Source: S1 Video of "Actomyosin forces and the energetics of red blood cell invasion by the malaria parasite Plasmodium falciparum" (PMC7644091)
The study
The authors make conditional mutants of parasite myosin motors and a myosin light chain in blood-stage P. falciparum, and use live video microscopy to test what these motors do when merozoites (motile parasites about 1 µm in size) encounter human red blood cells.

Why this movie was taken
It is an example from the PfMyoA-cKO line. Rapamycin treatment causes DiCre recombinase to excise the 3' end of the Pfmyoa gene, truncating the motor protein Myosin A. Treated schizonts were purified, held before egress with the inhibitor ML10, mixed with fresh human red blood cells, washed free of drug and filmed in PBS at 37°C with a 60x objective. The movie is a single brightfield panel with no fluorescent marker shown; recordings were made at 3 frames per second. The printed clock is in seconds, from 0 to 166. Any letters that appear are the authors' event marks. Scale bar 2 µm.

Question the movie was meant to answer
How do a merozoite without intact Myosin A and the red blood cell it meets behave over time?

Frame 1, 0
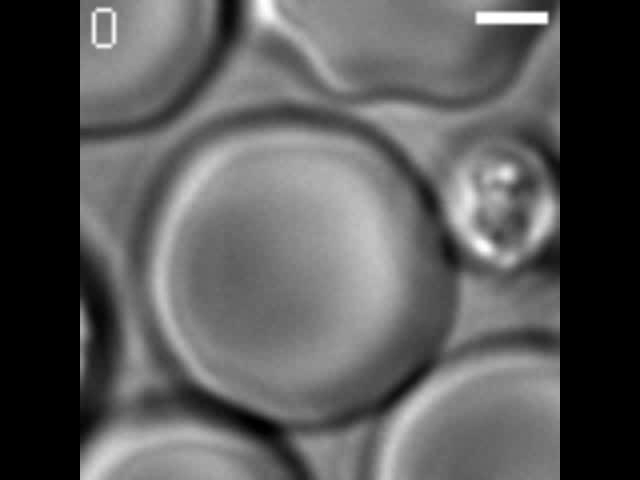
The system is a human red blood cell and the merozoites that may try to enter it. The red cell has no nucleus and cannot engulf anything, so its shape is set by a fluid bilayer anchored to a spectrin-actin skeleton, and invasion has to be driven largely by the parasite. From other work, a merozoite attaches and often deforms the host membrane strongly, reorients its apex, and secretes rhoptry and microneme proteins. The RON complex placed in the host membrane and AMA1 on the parasite then form a tight junction. Myosin A, held in the inner membrane complex beneath the parasite's plasma membrane, pulls on actin filaments linked to surface adhesins, driving the parasite through that junction. Truncating Myosin A asks which of these steps need its force and which can run on adhesion and secretion alone.

At clock 0 the central red cell appears undisturbed: it is a smooth disc about 8 to 9 µm across, its shaded centre fitting the normal dimple, with no indentation or spicules and no merozoite I can identify on it. The granular, refractile body touching its flank, about 3 to 4 µm across, is too large for one merozoite. It is probably a compact schizont or parasite remnant, but brightfield alone cannot settle which.

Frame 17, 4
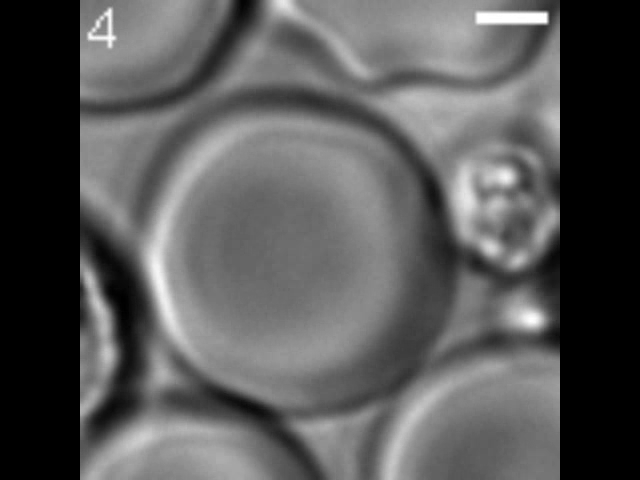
Merozoites may now be reaching the host, but invasion has not started. Between clock 3 and 4 a compact, refractile body just under 1 µm across comes into view beside the granular body, near the lower neighbouring red cell. Its size and sudden arrival fit a merozoite, probably recently released and carried by fluid, since merozoites barely propel themselves in suspension. Debris is also possible, and it has not touched the central red cell.

On the opposite flank, a larger cell with a granular, refractile interior advances steadily by roughly 0.7 µm, closing the gap to the central red cell. It is probably a schizont, either drifting or swelling before rupture, but too little of it is visible to decide. The red cell's edge there becomes straighter and more angular, and its dimple shading becomes more centred. Its soft spectrin-supported membrane is probably yielding to crowding and slight tilting, with no local indentation that would suggest a merozoite pulling on it.

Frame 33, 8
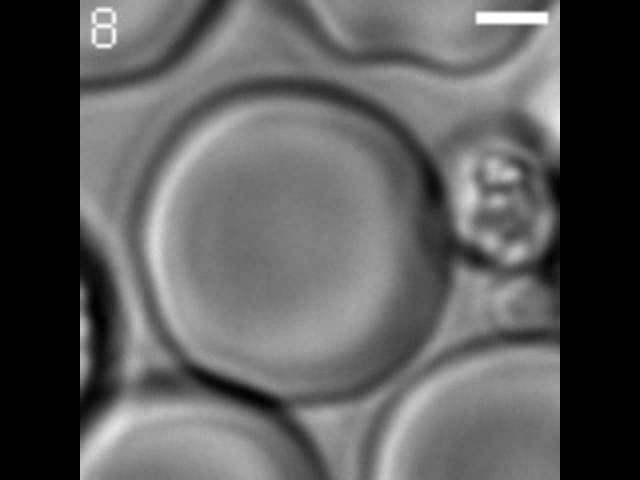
The central red cell recovers its rounder outline as crowding eases, showing how its spectrin-supported membrane stores and releases small elastic deformations without any parasite acting on it. The granular neighbour that had pressed toward it backs away by about half a micrometre, and the red cell's straightened flank curves outward again within a couple of seconds. This reversal weakens my earlier suggestion that the neighbour was swelling before rupture; drift or rocking explains it better. The border shared with the lower red cell stays flattened, so contact there persists.

The possible merozoite keeps nearly the same place but fades from a sharp refractile point to a faint, rounded body, probably because it tumbled or moved out of focus. It still has not reached the central red cell. The red cells shift slightly together while the larger granular body beside them barely moves, so that body may be stuck to the glass. No merozoite-driven indentation is evident yet.

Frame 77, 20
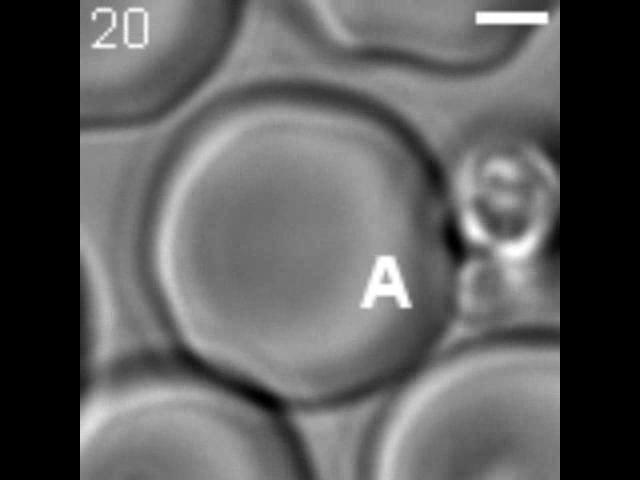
The merozoite has reached the central red cell and is staying attached, so this parasite can bind its host even where Myosin A should be truncated. The roughly 1 µm body next to the granular body crosses the remaining gap of about 1 µm soon after clock 8. It meets the red cell's edge by about clock 13 and is still there at 20, while the red cell shifts slightly. The authors' "A", which appears at clock 16, probably marks attachment. This strengthens my reading of a merozoite rather than debris.

Fluid or a tug from the granular body probably carried it across. Holding on needs only surface adhesins and ligands binding red cell receptors. The host membrane shows no clear pit or wrapping at the contact, which fits weak motor force, though deformation could still come later. In other work, blocking the parasite's actin with cytochalasin D left most merozoites deforming their red cell weakly or not at all (PMC4344246). The straightened flank on the opposite side is best explained by neighbouring red cells crowding in. Brightfield cannot show whether the merozoite's apex faces the host.

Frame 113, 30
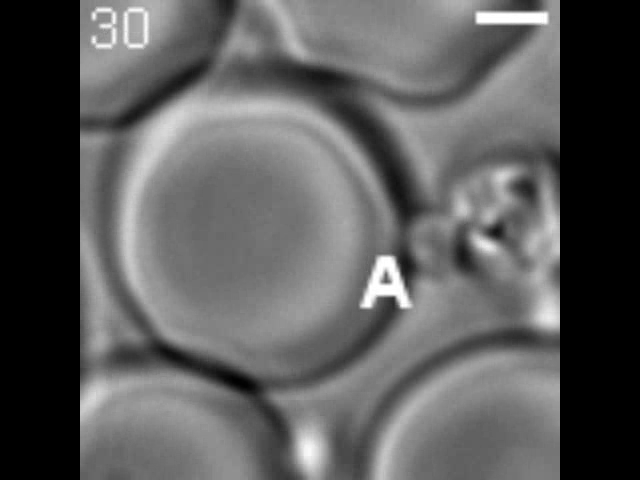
The merozoite's grip on the host survives a real mechanical test. The red cell drifts about 1.3 µm away from the granular body, opening a gap between them, and the roughly 1 µm parasite travels with the red cell, still at its edge at clock 30. Adhesin-receptor bonds are therefore holding against drag and perhaps a tug from the granular body, which the parasite may still touch. It also ends up roughly half a micrometre further around the red cell's rim. Rotation of the red cell or passive rolling could explain this, so I would not call it gliding or reorientation.

The host membrane follows a smooth curve, with at most a slight corner at the contact and no wrapping. Its straightened opposite side fits pressing against neighbouring red cells. The granular body changes from a rounded ring to an irregular clump with a dark spot, probably a tumbling parasite remnant with haemozoin, although rearranging merozoites are possible. Neither junction formation nor entry is visible.

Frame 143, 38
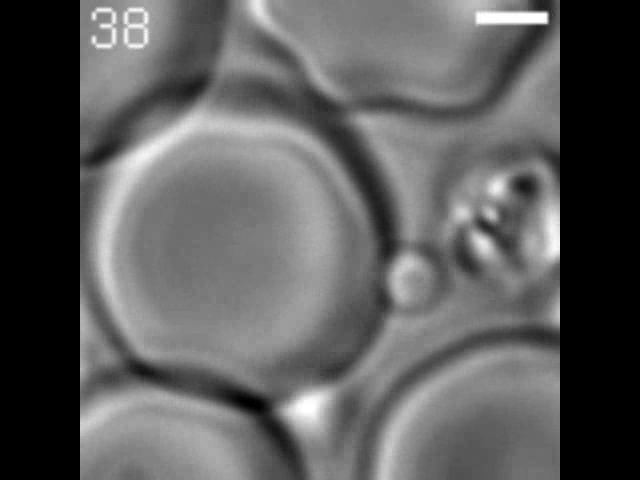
The merozoite is now held by the red cell alone, settling the earlier doubt about a tether to the granular body. By clock 34 a gap separates it from that remnant, and at 38 it still sits on the host's rim while the crowded red cells shift. Adhesin-receptor bonds are therefore enough to keep it there.

The parasite looks narrow and flattened along the host surface at 31 to 32, then plump by 34 and round by 38. At the same time it slides back along the rim by roughly half a micrometre or more, undoing the shift it had made by 30. An ovoid cell rocking on its contacts, with some change of focus, would produce this. It could include apical reorientation, but the apex cannot be resolved. A movement that reverses within seconds fits passive rolling or host rotation better than steady gliding.

The host rim bends only slightly at the contact, without a deep pit or wrapping, consistent with little motor-driven pull. A bright mobile body also reaches the cleft with the lower red cell; it may be another merozoite or debris. The parasite remains outside, with no entry visible.

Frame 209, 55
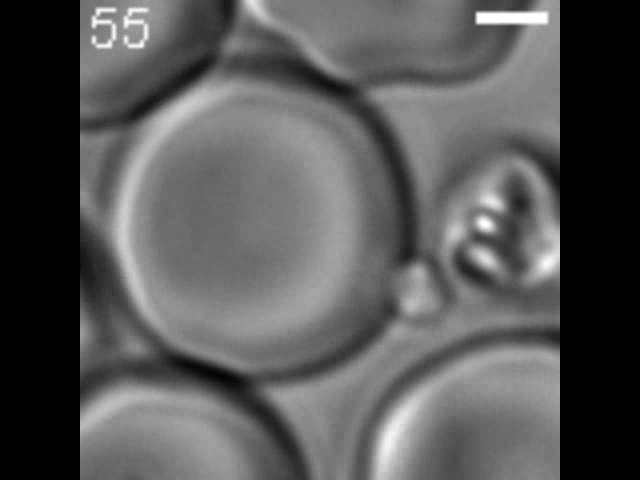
The merozoite is bound but stalled at the host surface: about 40 seconds after contact it still sits outside the red cell's rim. It almost vanishes at clock 49, which could be mistaken for entry, but a body of similar size is back at the same contact by 52, so it probably swung out of focus on its adhesive bonds. Its outline changes from round to angular by 55, again fitting pivoting. It also lies nearly 1 µm further along the rim than at 38, toward the lower neighbour, having moved mostly after 52. The contact can therefore roll or re-form without letting go. Apical reorientation remains possible but unresolved.

The red cell shifts about 1 µm toward the parasite remnant and becomes rounder as crowding changes, carrying the merozoite with it. The rim has at most a shallow notch at the contact, with no wrapping and no spicules. Adhesion alone could explain that, and the lack of deep deformation fits weak motor force, though some intact merozoites also deform their host little. The bright body in the lower cleft drifts in and out until about 43 and does not stay, so it had not attached firmly there.

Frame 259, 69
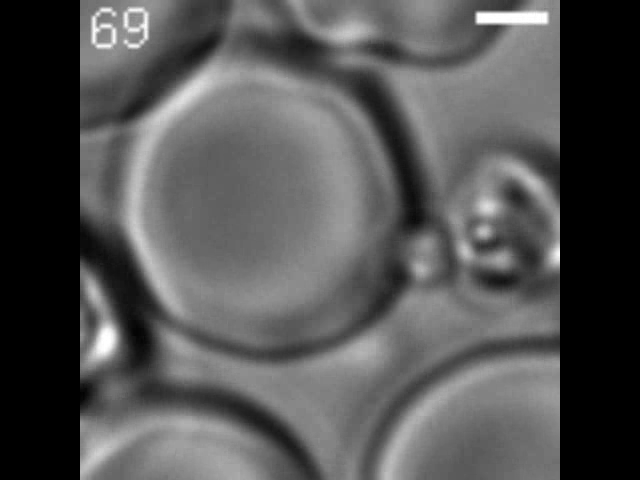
The merozoite remains bound but uninvaded more than 50 seconds after contact, so adhesion is lasting without visible progress into the host. As the red cell shifts by roughly 0.7 µm, the parasite stays on its rim but not at a fixed point. It edges a little further toward the lower neighbour by about 60, then swings back by about 1 µm between 63 and 67. This to-and-fro fits rolling on adhesive bonds or rotation of the host more than sustained gliding. It turns faint around clock 64 and is distinct again by 66, another swing in focus rather than entry. By 69 it lies between the host and the parasite remnant, probably touching both, so the remnant may again share some load.

The host becomes more angular mainly because its neighbours rearrange. Contact with the lower red cell loosens, while the granular neighbour on the far flank presses in from about 64 to 69 and flattens that side. The host's flank leading to the merozoite also straightens, ending in a shallow corner at the contact. Adhesive tethering under crowding could produce this, and a weak parasite pull is possible. There is still no deep pit or wrapping, and uneven shading near the contact could simply be tilt.

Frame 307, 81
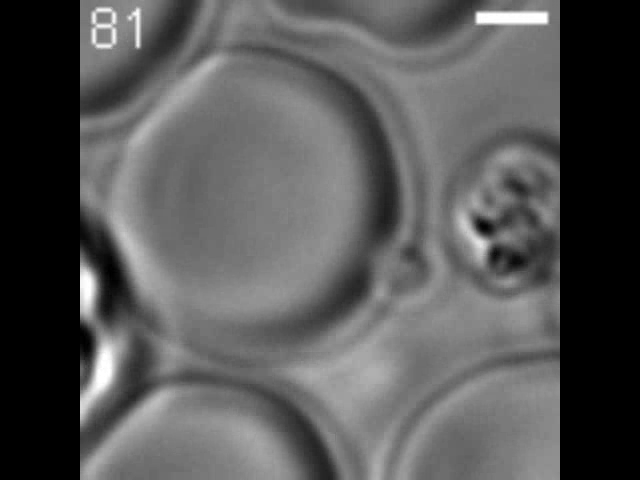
The merozoite is still bound outside the red cell more than a minute after contact, so attachment has not visibly progressed to entry. It stays on the rim through clock 79, then at 81 lies roughly half a micrometre from its earlier position as the red cell shifts away from the parasite remnant. A clear gap reopens between parasite and remnant, so host adhesion alone again carries the load.

The red cell's dark rim is interrupted beside the merozoite, but this is not a new step: the same pale break, set inward by no more than about 0.2 to 0.4 µm, has accompanied the contact since the mid-30s without deepening. It fits a shallow, steady adhesive dent, or the parasite shading the rim it overlaps. At 80 to 81 the focus changes across the whole field, which turns the merozoite from bright to dark and draws faint outer contours around every cell. The contour passing around the parasite is therefore no evidence of wrapping, and the small dark spot on it does not identify its apex.

The host's far flanks stay straight where neighbours crowd it, showing passive membrane yielding. No spicules are visible, so there is no sign yet of the echinocytosis that can follow parasite secretion.

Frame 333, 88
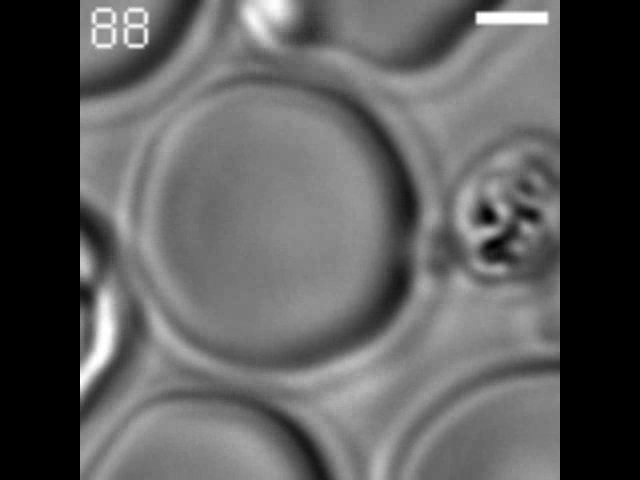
The merozoite is still held outside the red cell, and its contact deforms the host no more than before. The break in the dark rim persists at the parasite's contact while the focus and cell positions change, which suits a small local dent of roughly 0.2 µm. Adhesion could bend the bilayer and spectrin skeleton this little, though weak parasite pull or shading by the merozoite itself remains possible.

The red cell moves toward the parasite remnant and rounds up as crowding eases. From 84 on, the merozoite shifts about 1 µm back along the rim, reversing its drift of the previous interval, then is faint and pinched against the remnant by 87 to 88. Host rotation, rolling or the remnant's drag could cause this as readily as gliding.

A soft bright spot crosses the red cell from 84 to 86, but the merozoite stays visible outside, so this is probably a body drifting above or below rather than entry. Another refractile body, a merozoite or debris, passes along the upper neighbour.

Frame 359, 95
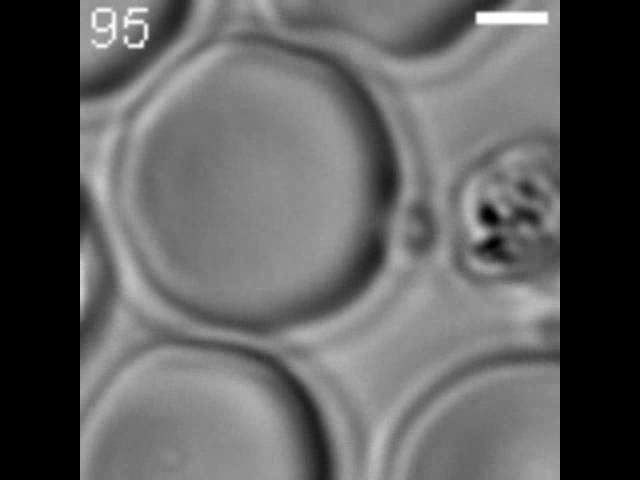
The merozoite passes another pull test and stays bound to its host without advancing into it. Until about clock 93 it remains close to the parasite remnant. The lower red cell then crowds up against the central one, which moves roughly 1 µm toward its upper neighbours, mostly in the last two or three seconds. The remnant barely moves, and by 95 a clear gap separates it from the merozoite, which has travelled with the host. Adhesin-receptor bonds therefore outlast any contact with the remnant.

The parasite keeps nearly the same place on the rim, so nothing suggests continuing gliding. The break in the host's dark rim moves with it, strengthening the case for a local effect of the parasite: probably a shallow adhesive dent, though optical shading by the merozoite could still contribute. At 95 the parasite is plainly outside, slightly elongated along the surface, with no wrapping. The host's newly straightened flank faces its upper neighbour, so crowding explains that shape, and no spicules are evident.

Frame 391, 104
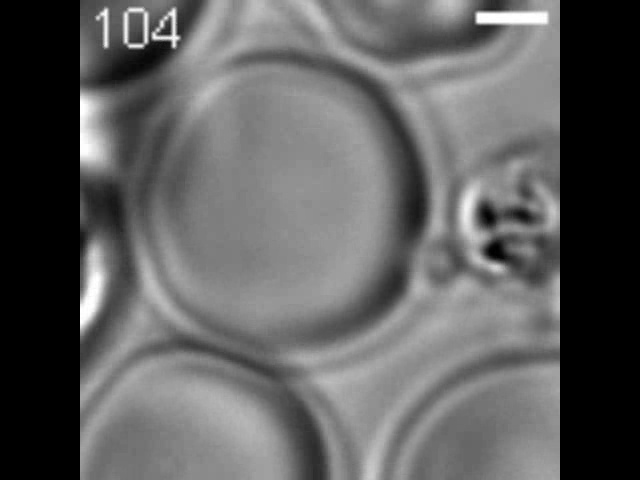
The merozoite shifts along its host's surface but still does not enter, more than 90 seconds after contact. It follows the red cell's small movement until 97, fades near the parasite remnant at 98, and by 100 sits roughly 0.7 µm further around the rim, easing partly back by 104. A brief move next to the remnant that then partly reverses suggests passive rolling or host rotation as adhesive bonds break and re-form, more than sustained gliding, though residual motility cannot be excluded.

The break in the host's dark rim moves with the parasite, and the flank beside it looks notched at 100 to 101 and again at 104. The inward step stays at or below about 0.3 µm, no deeper than earlier, so the spectrin-supported membrane probably carries a small, steady dent under the contact, and parasite shading may exaggerate it. Adhesion is enough to explain it; there is no deep wrapping.

A refractile neighbour crowds the far flank from about 101, probably pushing the host toward the remnant and tilting or overlapping its edge. By 104 the merozoite almost touches the remnant again. No spicules appear.

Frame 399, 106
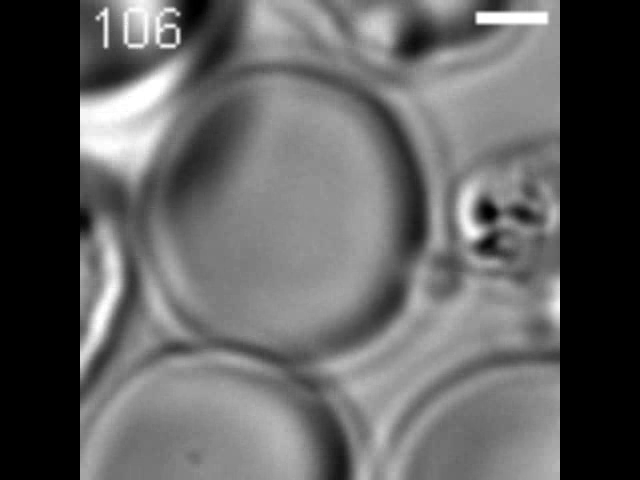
The red cell's flank yields where its neighbours press, while the merozoite on the opposite side stays bound and outside. Within about a second the two refractile neighbours rearrange, opening a wedge of medium between them, and the host's facing flank straightens. A broad, dark oval shadow appears just inside it as the wedge becomes very bright, then persists with it. That lockstep makes light bent by the refractile neighbours the likelier cause, although the bilayer and spectrin skeleton may also have tilted there under crowding. Its size and its position far from the parasite argue against an entry vacuole.

The host shifts about 0.4 µm toward the lower red cell, and the merozoite and its shallow notch travel with it, so the adhesive bonds hold through another push. The contact still shows no wrapping. The parasite turns more distinct and rounded, then softer again beside the remnant, consistent with a small pivot or focus change. No spicules are visible.

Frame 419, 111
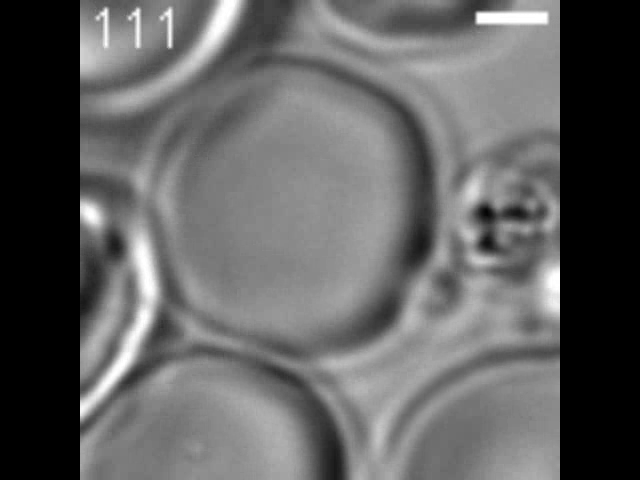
The crowding-induced shape change is relaxing in part, and the merozoite is still bound outside about 98 seconds after contact. The dark oval in the host's far flank narrows from 108 to 110, then fades sharply by 111, just as the bright wedge between the refractile neighbours dims. It darkened and faded with that wedge, so it reports the neighbours' optics more than a lasting fold in the host membrane. The red cell does not simply round up: the lower-flank neighbour presses in, and the host becomes more angular.

Mostly in the last second or two, the merozoite shifts roughly 0.3 to 0.5 µm along the rim, and the notch follows it. This favours a local dent that travels with the adhesive contact, or shading by the parasite, still without wrapping. Slight host rotation or rolling explains the shift as well as weak motility would. The parasite's interior now looks more structured, perhaps after pivoting, but its apex remains unresolved. No entry or spicules appear.

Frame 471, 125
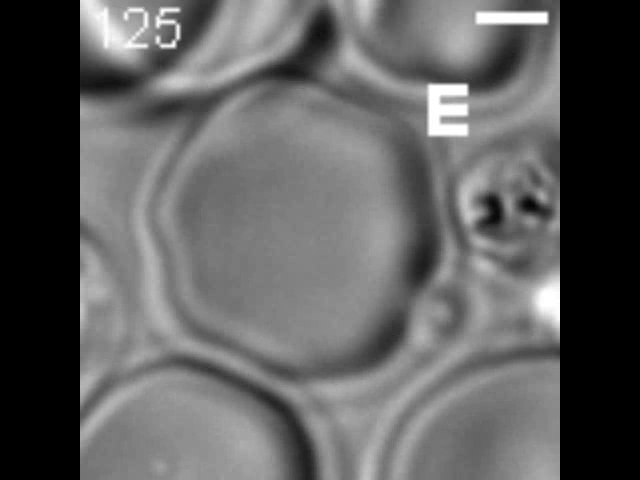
The host is probably entering echinocytosis, a change in its own shape, while the merozoite remains outside. The granular neighbour on the far flank withdraws from about 114, yet the red cell does not round up there: from about 120 the freed flank forms a corner, and by 125 it has a shallow concavity. On the merozoite's side, the rim next to the contact stays dark while the flank beyond it straightens and pales, leaving a distinct dark patch by 125. The authors' "E", which appears at 125, probably marks this onset, although no spicules have formed. Crowding, my usual explanation for angularity, cannot readily account for the freed flank, though neighbours still press the top.

In other work, merozoites whose actin was blocked with cytochalasin D could not enter, yet still reoriented and triggered echinocytosis, which was attributed to rhoptry release (PMC4344246). If that applies here, this merozoite has probably oriented its apex and discharged rhoptry material despite truncated Myosin A, separating secretion from motor-driven entry. The movie cannot show secretion or a junction directly.

The parasite follows the host's roughly 0.6 µm shift, still bound beside its notch without wrapping. Its paler centre and ring-like outline by 125 could reflect pivoting or focus.

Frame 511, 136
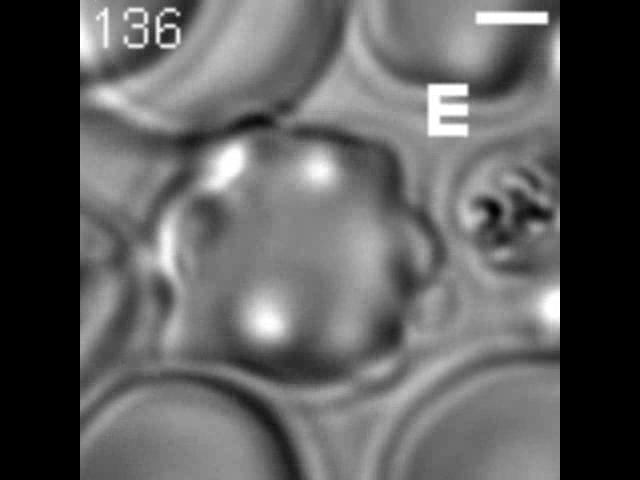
The red cell is now in overt echinocytosis, confirming the onset suspected at 125. Its membrane buckles at the far flank and upper shoulder around 128 to 129. Over the same seconds the dark patch beside the merozoite sharpens, and a faint curved contour around it grows into a rounded lobe, clear by 133. Rounded projections, focusing light as bright spots, appear across the cell's face from 130 and strengthen by 132. By 134 to 136 the rim is scalloped, and the cell's outline has shrunk from about 8 to 7 µm. Projections probably take up membrane as the body rounds; water loss could contribute, but brightfield cannot measure volume.

Buckling begins beside the merozoite and on the opposite flank within a few seconds, so this is a cell-wide change, while the neighbouring red cells stay smooth, arguing against a bath effect. Probably secreted parasite material or ion entry, perhaps calcium, upsets the bilayer's balance with its spectrin skeleton; in other work, opening the calcium-permeable channel PIEZO1 made human red cells echinocytic within 30 seconds (PMC10113305).

The merozoite fades but remains outside, its ring still visible under the new lobe. The lobe is probably a host protrusion, not entry. Secretion without completed invasion now looks more likely, with truncated Myosin A failing to supply the entry force.

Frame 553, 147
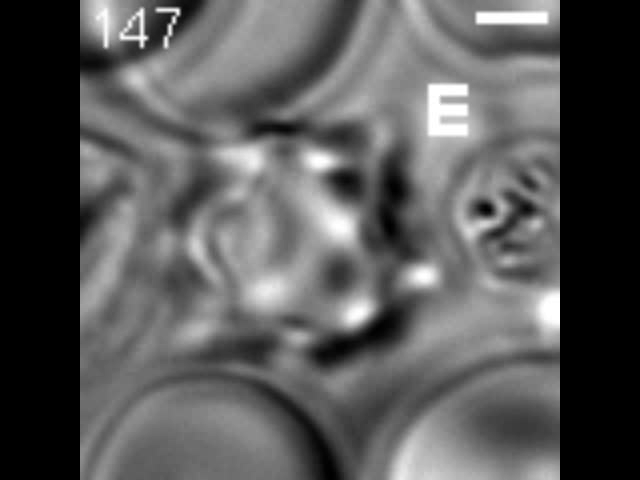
The red cell's echinocytosis deepens from a few broad bumps to a crown of narrower projections. Little changes until 137. By 140 to 142 the flank nearest the merozoite has buckled into folds and knobs, and from 143 the projections sharpen all around the rim. The main body contracts to roughly 6 µm across. This progression fits a bilayer whose outer leaflet has gained area relative to the inner one, with the spectrin skeleton limiting how far each bulge spreads. Calcium entry, with potassium and water loss, may add shrinkage, but brightfield cannot show ions or volume. The neighbouring red cells keep smooth outlines, so the cause still appears confined to this host.

The merozoite comes back into focus at 138 to 139 as a plump, bright body about 1.3 µm long, pressed against the host's outer edge below the lobe. By 140 it has moved about 1 µm along with the shifting host and lies close to the parasite remnant. It can be followed from there as it narrows to a compact, refractile body just under 1 µm across, still outside the rim at 147. This continuity makes it very probably the attached merozoite, turned or out of focus, more than a spicule tip. The round dark spot inside the host's outline is more likely a spicule or hollow seen end-on than an internalised parasite, because no passage through the rim is visible.

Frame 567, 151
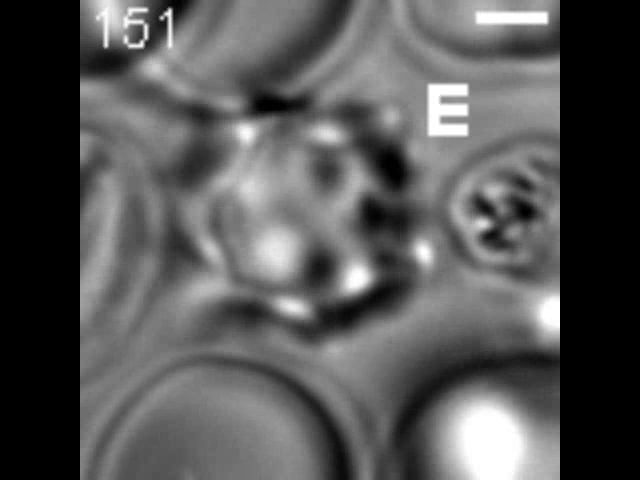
The red cell remains a fully developed echinocyte, and its membrane is now redistributing among projections more than the body is shrinking. Over the last two seconds or so, the ridge across its face breaks up, a broad rounded bulge stands out, and the dark band on the flank above the merozoite contact divides into separate knobs. Membrane probably keeps gathering into distinct bulges, held between spectrin attachments, although an abrupt focus or tilt change near 149 sharpens part of this pattern. One lower neighbour changes too, gaining a brilliant centre and a thick dark rim between 147 and 151. Its outline stays smooth, so it is probably tilting or rounding up and not becoming an echinocyte.

The host shifts about half a micrometre or slightly more toward its upper neighbour, and the compact refractile body at its rim travels with it, looking narrower and closer to the membrane. It is probably still the merozoite, bound outside, though a spicule tip remains possible. The dark spot inside the host now has a similar partner that moves in parallel, strengthening the reading of surface hollows or end-on spicules over an internalised parasite.

